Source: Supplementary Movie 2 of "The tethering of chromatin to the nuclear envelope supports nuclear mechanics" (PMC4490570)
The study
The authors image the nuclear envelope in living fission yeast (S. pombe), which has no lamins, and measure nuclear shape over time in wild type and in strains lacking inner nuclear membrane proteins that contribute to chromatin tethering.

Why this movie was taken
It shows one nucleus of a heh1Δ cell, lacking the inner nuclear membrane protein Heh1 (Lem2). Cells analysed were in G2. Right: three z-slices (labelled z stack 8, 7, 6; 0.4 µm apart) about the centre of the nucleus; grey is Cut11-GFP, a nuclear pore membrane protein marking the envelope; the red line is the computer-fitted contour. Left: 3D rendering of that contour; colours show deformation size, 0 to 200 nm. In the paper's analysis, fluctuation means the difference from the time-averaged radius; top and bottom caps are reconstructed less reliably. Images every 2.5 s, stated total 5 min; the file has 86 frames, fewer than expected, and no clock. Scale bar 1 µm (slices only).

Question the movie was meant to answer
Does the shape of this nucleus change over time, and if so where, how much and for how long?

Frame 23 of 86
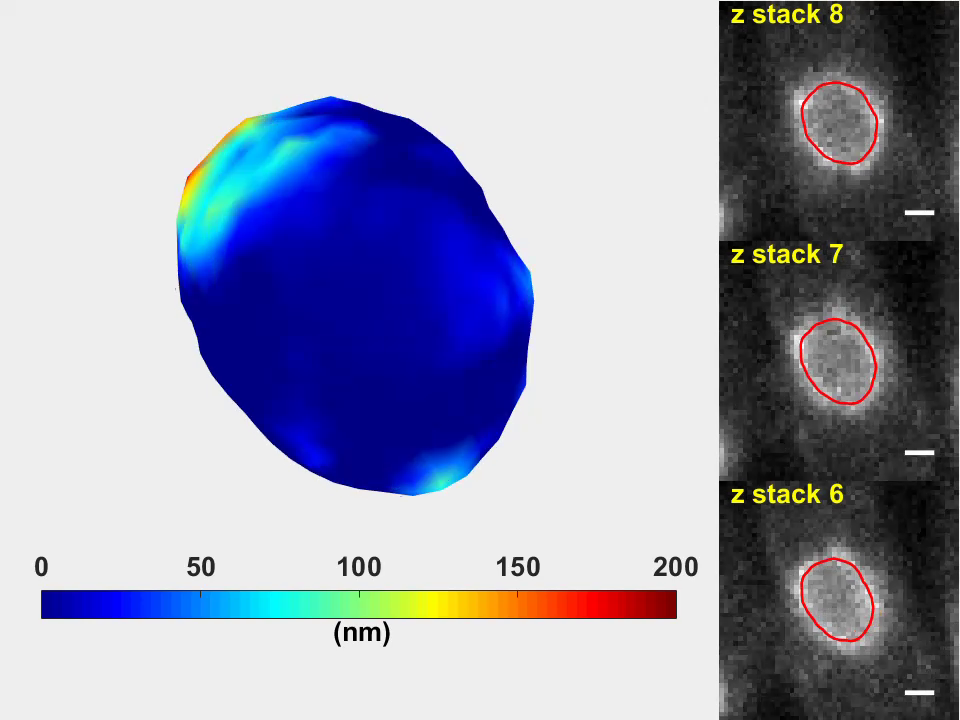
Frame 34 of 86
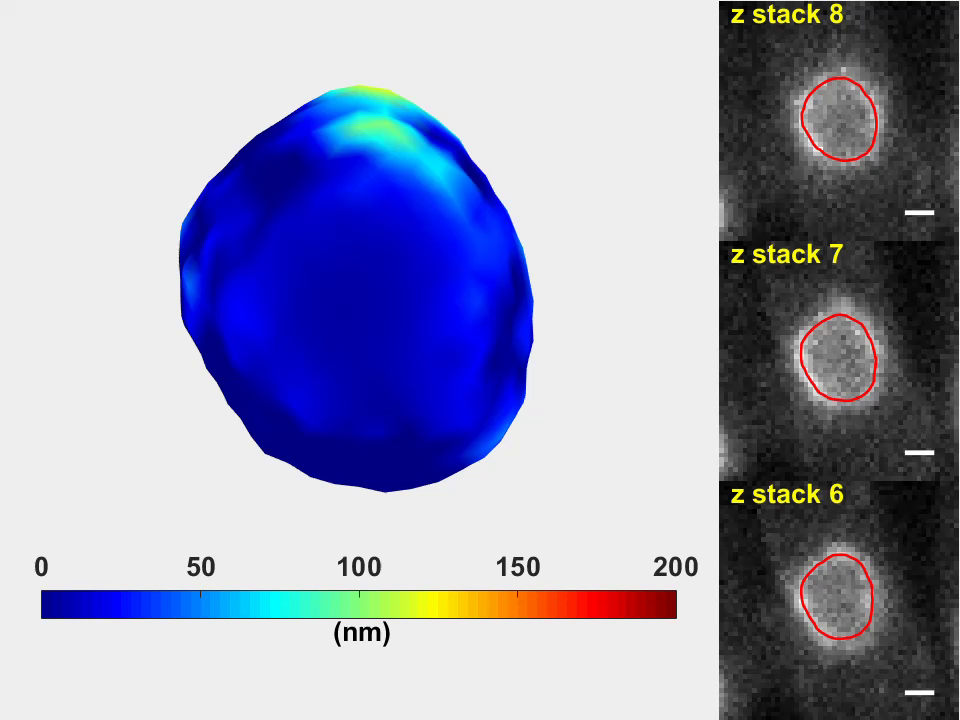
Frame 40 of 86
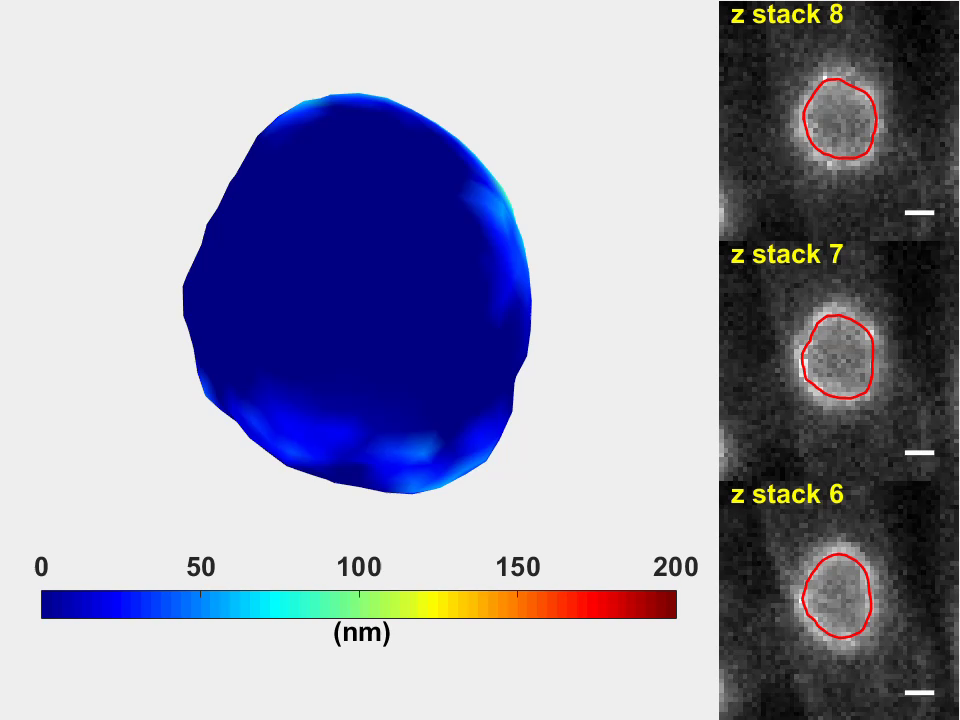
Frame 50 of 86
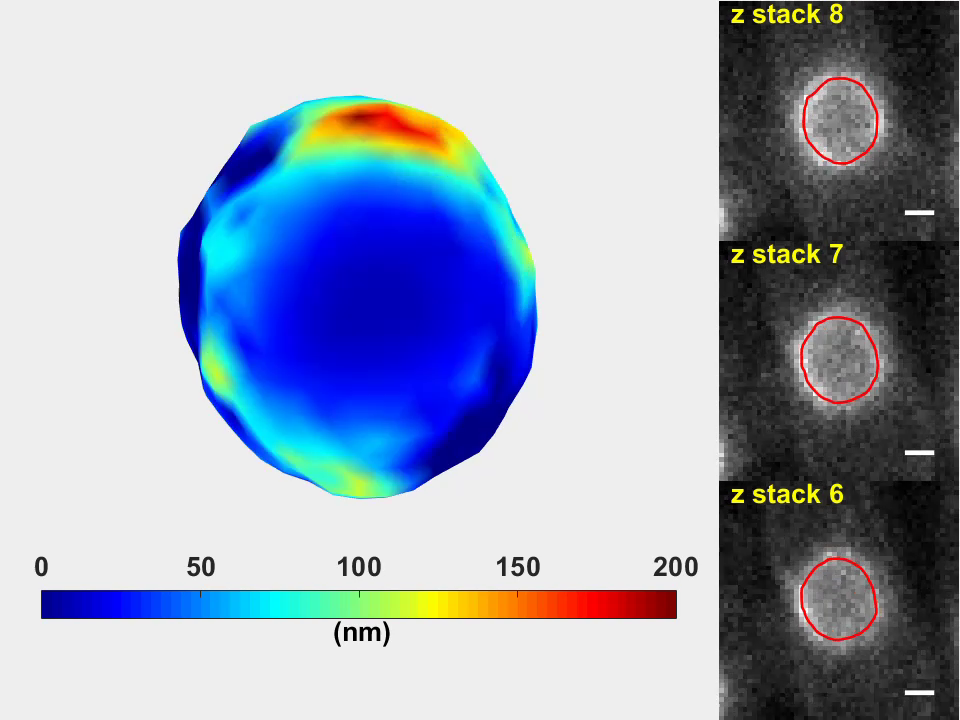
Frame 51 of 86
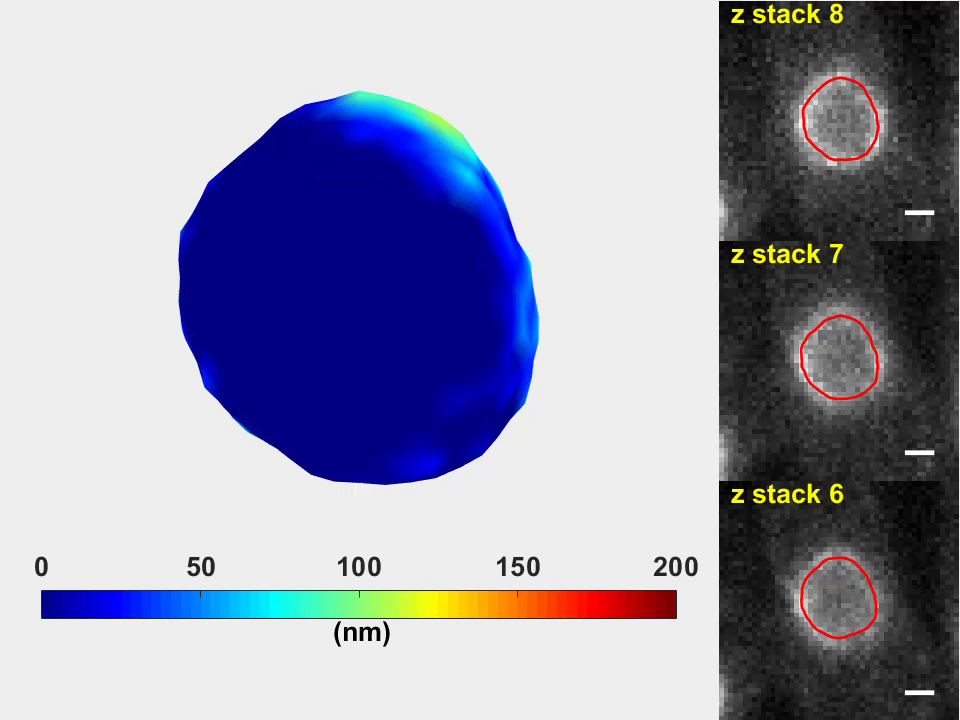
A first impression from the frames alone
The raised site travels one way around the nucleus, as if a bulge circulates or an elongated nucleus slowly turns. Taken in order, the strongest supported displacement sits on the first shoulder (frames 18 to 30), the tip (32 to 37), the opposite shoulder (39 to 51) and the flank beside the first end (59 to 66). These sites lie in sequence around the outline, covering roughly half of it in about two minutes at the nominal rate. Independent microtubule pushes would be expected to appear at unrelated sites. A one-way path instead suggests a turning elongated nucleus, an attachment site moving over the envelope, or a deformation passed on through the membrane and chromatin. The notes describe each move but not the common direction. It is one pass in one nucleus, with flicker and reversals (frames 54 and 57), so chance ordering is possible.

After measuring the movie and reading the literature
Moving colour patch, but the nucleus does not turn
A coloured patch does sweep half-way round this one yeast nucleus, but the outline makes no net turn and no single bulge travels; rounding, rocking and small shifts, viewed against the average shape, account for the sweep, although a weak two-sided shape wave cannot be ruled out.

The first reader saw correctly. In this one heh1Δ nucleus the warm patch moves clockwise, from the upper left (frames 17-24), over the top (32-50), to the right flank (62-66), and then goes back. Three of three slices agree. The named meanings do not hold up.

The nucleus does not turn. Its absolute long axis changes by -2° over frames 18-66, whereas a simulated 150° turn reads as -146°. Nor does one bulge circulate: opposite sides rise together (+0.66; simulated single bulge -0.13).

What does change is a two-lobed elongation. It falls from 150 to 46 nm while the axis rocks within 27° and the mean radius stays put. The colours show departure from the time-averaged radius, so this combination can look like circulation. Simulated rounding plus rocking, timed as in this movie, sweeps -126°, against -129° measured; rounding alone gives -92° and rocking alone -5°. The authors' filtered centroid leaves some nuclear displacement in the map, which makes it one-sided. Shape plus displacement correlates with colour at 0.78 in frames 18-66, against at most 0.40 when shifted in time. Across whole movies displacement helps in five of six.

Several results limit this. My reference-shape test, where the sweep vanishes against other references, is not decisive: a simulated true two-lobed wave on a fixed ellipse also leaves the absolute axis unturned. Removing linear trends leaves a sweep of -188°. Rocking shifted to random times reproduces the sweep in only 2% of runs, although phase-randomised surrogates do so in 27% or more. The outline alone cannot separate a weak shape wave from coordinated rounding and rocking. I prefer the latter (about 75%) because the elongation falls steadily, and because nothing else marks a travelling agent.

In five other nuclei, none drifts as far in the same window. Each does so in its own best window, two clockwise and three counter-clockwise, so there is no shared direction. Two almost round nuclei have a poorly defined axis and are no evidence either way.

Microtubule pushing as the cause is inferred from the paper's drug data and known oscillations. Turning of the contents is untested: Cut11 patterns were too noisy. The paper reports no circulation; Fig. 1e shows one wild-type fluctuation shifting in angle, without comment. What remains is a caution: read direction from absolute contours, not from residual colour alone.

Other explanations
1. Real two-lobed deformation rotating on a static elongated nucleus (about 15%). For: smooth in 3 of 3 slices; survives detrending (-188°); simulated wave also leaves the absolute axis unturned. Against: elongation falls steadily (-1.38 nm per frame), which a static ellipse does not require; direction varies among nuclei. With only the outline, a wave and coordinated rounding plus rocking are nearly the same description.
2. In-plane turn of the elongated nucleus (about 2%). Against: -2° versus -146° in the control; whole-shape best match blocks 3 to 8 at 0°, r 0.92. A turn of a round body inside unchanged outline is not tested.
3. Single travelling bulge or attachment site (about 3%). Against: antipodal +0.66 versus -0.13.
4. Chance ordering of independent slow fluctuations (about 5% as the whole account; overlaps with the main explanation). For: phase-randomised surrogates match the 18-66 drift in 27% (slices), 59% (colour), 28% (render-origin) of runs. Against: time-shifted rocking on rounding matches in 2%.
5. Contents turning: not testable. Rim Cut11 shifts are mostly near 0-10° between well-correlated blocks but with outliers up to 160°.

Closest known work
Nearest: PMC4490570 (source, opened). Same data and method; it reports large, slow, microtubule-dependent heh1Δ fluctuations, and Fig. 1e shows an unremarked angular shift. What is left: the shape decomposition (rounding, rocking, no net turn) of this nucleus and the caution about reading direction from residual maps; no new biology established.
PMC6829894 (review, opened at keywords): interphase nuclear and SPB oscillations from alternating microtubule pushes; consistent with rocking, no interphase yeast rotation in passages read.
PMC8015250 (opened at keywords): MT-dependent SPB oscillation and envelope deformation; no turning in passages found.
PMC12084157 (opened at keywords): true travelling membrane deformations in microtubule-filled vesicles, both directions, tied to measured microtubule flow; ours has no such flow measurement.
PMC10338514 (opened at keywords): animal nuclei, reference = ten frames before the event; no travel found in passages searched.

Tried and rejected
Single bulge (antipode test) and rigid turn (absolute axis, positive control), both a check. Reference test as proof against a wave: withdrawn after a check. Swept-area statistic: null in the main movie but weak in its control (136° turn p=0.21), so not used. Its m=3 values in wild type were p=0.023 and 0.041 and one m=1 value in heh1Δheh2Δ 0.030, unadjusted among 36 tests. Rim Cut11 as rotation marker: too noisy. Filtered-centroid reconstruction: r 0.69/0.68 in main with cutoff fitted, but in some movies the raw centroid did as well. The colour peak itself jumps (-60° at frame 26) and lags the model at frame 56 (90° v 15°). Duration of about 120 s rests on the nominal 2.5 s rate.

